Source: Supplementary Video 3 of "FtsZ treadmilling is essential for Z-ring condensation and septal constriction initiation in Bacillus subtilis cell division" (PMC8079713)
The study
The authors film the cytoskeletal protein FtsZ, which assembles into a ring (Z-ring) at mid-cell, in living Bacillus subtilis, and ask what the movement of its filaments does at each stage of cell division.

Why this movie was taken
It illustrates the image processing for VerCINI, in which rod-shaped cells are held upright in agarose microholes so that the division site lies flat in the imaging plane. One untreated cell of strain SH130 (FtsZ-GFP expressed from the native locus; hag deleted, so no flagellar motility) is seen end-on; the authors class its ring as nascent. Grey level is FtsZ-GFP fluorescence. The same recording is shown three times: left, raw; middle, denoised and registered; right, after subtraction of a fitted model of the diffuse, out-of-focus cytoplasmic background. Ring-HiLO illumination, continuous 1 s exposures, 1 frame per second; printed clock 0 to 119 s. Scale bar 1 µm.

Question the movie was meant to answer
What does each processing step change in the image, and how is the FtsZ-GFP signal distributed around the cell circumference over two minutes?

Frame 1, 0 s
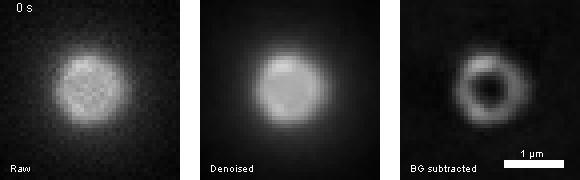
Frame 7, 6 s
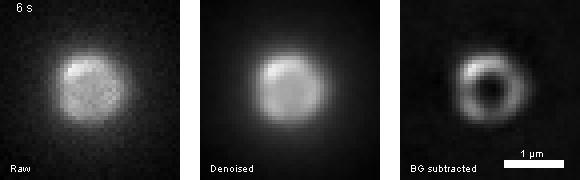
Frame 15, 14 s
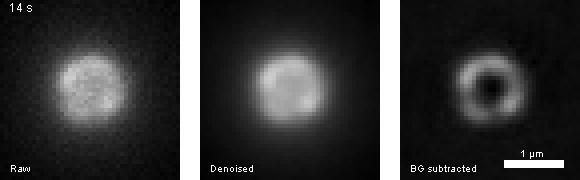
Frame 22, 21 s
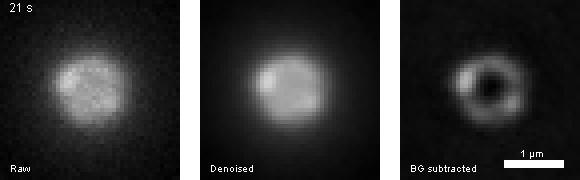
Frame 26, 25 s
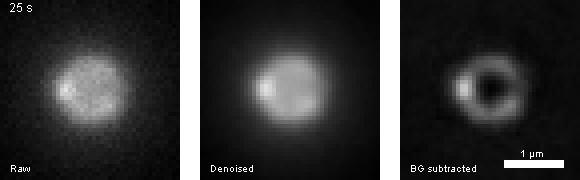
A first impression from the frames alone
The zone richest in FtsZ may make most of one turn in a single rotational sense, relayed through dispersal and regathering. Seen: the notes treat the episodes separately, but together they progress one way. By eye, the dense patch is about 75° on at 25 s and about 135° on at 47 s. The leading end of its arc is near 165° at 56-68 s. The patch derived from that end is near 225° at 87 s, the long arc is near 255° at 98 s, and the filled join is near 300-315° at 107 s. That is over three-quarters of a circumference, averaging roughly 20 nm/s, within the reported treadmilling range. The progress is not clean: the arc's rear end goes backward at 56-68 s, the last step is a filling jump, and the maxima move back after 107 s. Inference: one filament polarity may keep a lasting majority, with directional memory far longer than a subunit's residence time. A slowly precessing tilt of the cell could also send a bright sector round the ring.

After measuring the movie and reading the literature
One moving FtsZ patch, not a turning ring
In one early division ring a bright FtsZ patch really does travel about 135 to 160 degrees in one sense, but the impression that the rich zone makes most of a full turn comes from linking it to later patches that stall or move the other way, and simulated patches of random direction give a similar pattern often enough that no lasting direction is shown.

Two decisive tests could not be run: a membrane dye to exclude tilt, and a population of nascent rings. This is one cell, and the cause is untested.

FtsZ clusters move by treadmilling: filaments grow at one end and shrink at the other, so a cluster's direction reports its polarity. If the rich zone circled once in a single sense, surviving dispersal and regathering, the ring would remember polarity longer than one filament lasts.

I unwrapped the ring from all three panels. The first half is real: from 0 to 57 s one bright cluster travels from 112 to 246 degrees at 18 nm/s, with positive drift in 89% of frames. It is in the raw panel and does not depend on the chosen centre. A tilt sector is unlikely: the halo is only 1-7% lopsided and at 48-66 s points almost opposite the bright side.

The rest does not simply continue this motion. From 57 to 68 s there is no net drift. A faint streak then runs from 258 to 320 degrees, and its patch nearly stalls at 331-349 degrees. Another patch meanwhile moves backward from 114 to 69 degrees, so the late join is at least partly a head-on meeting. A best path can be drawn for +270 degrees, but integrated drift is about 100 degrees, and the first angular mode is ambiguous.

Is direction inherited? In simulated rings with random senses, a second half as one-sided as this follows such a first half in 20-24% of cases. Against my reading, both halves together occur in only 4-6.5%, a path this long and bright in 1.5-4.5%, and 6 of 8 measured rings keep their sign (4 expected). For a displayed cell and a pattern chosen after viewing, this is weak evidence either way.

The relay repeats in 0 of 3 other nascent rings, with net drift +13, +2 and -73 degrees. The apparent fourth is this same recording (r = 0.9996).

The paper plots this kymograph in Supplementary Figs 6 and 7a and describes treadmilling and immobile filaments that collide and arrest. I found no ring-wide direction analysis. One other nascent kymograph there looks one-sided. Later modelling finds polar bands with low global polarity.

My reading: one long-lived cluster followed by chance succession (about 80%); a transient polarity majority is not excluded (about 13%). The authors' 234 nascent rings could settle it.

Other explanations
(a) Lasting polarity majority, direction inherited across dispersal: about 13%. For: asymmetry +0.63 and +0.44 in the two halves, 6 of 8 rings keep sign. Against: pause and back-spread at 57-68 s, stalled second patch, opposing patch, 0 of 3 other nascent rings with a long one-sense relay, second half matched by chance in 20-24%.
(b) Precessing tilt or focus sector: about 3%. Against: the halo has 1-7% first-mode modulation and at 48-66 s points almost opposite the ring's bright side (about 30 vs 210 deg), while ring modulation reaches 47%; the authors excluded tilted cells by z-stack. For: the weak halo phase does shift over the movie, and at 18-36 s lies on the bright side, as blur from the patch would also give. Not fully excluded.
(c) Whole-cell rotation: about 1%. Stationary and opposite tracks coexist; hag deleted to prevent rotation.
(d) Registration, centring or background-model artefact: about 3%. Same tracks in the raw panel; insensitive to centre.

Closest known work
Nearest: PMC8079713 (source; opened): same cell and kymograph, moving and immobile patches; no ring-wide directional analysis. What is left as new is only an untested idea, that sense is inherited between successive patches.
PMC11473364 (opened, passages): treadmilling FtsZ in simulation and AFM gives nematic order with polar bands, high local but low global polar order; compared with B. subtilis rings. Makes local lanes plausible, not a global sense; no per-ring net rotation found in passages read.
PMC6917738 (opened, passages): in vitro bundles predominantly polar; ZapA raises directional persistence. Same idea of directional memory; flat membrane, E. coli proteins.
PMC10994842 (opened, passages): PBP2B in upright B. subtilis changes direction; different protein.
PMC5979038, PMC10709145 (abstracts only): FtsZ rings and chiral assemblies in vitro.
PMC6386697 (abstract only): bidirectional FtsZ treadmilling.

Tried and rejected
First-mode phase: uninformative, amplitude collapses near 72 s. Halo asymmetry in the raw panel: confounded by unregistered drift, replaced by the denoised panel. Monotone-only path search: mirrored and mature rings also gave long, lower-scoring paths. Video 2: background not subtracted and clock inconsistent with the stated interval, so not scored. Simulation: Gaussian patches, approximate distributions from the paper, not fitted, nascent density of 1.3 not covered.

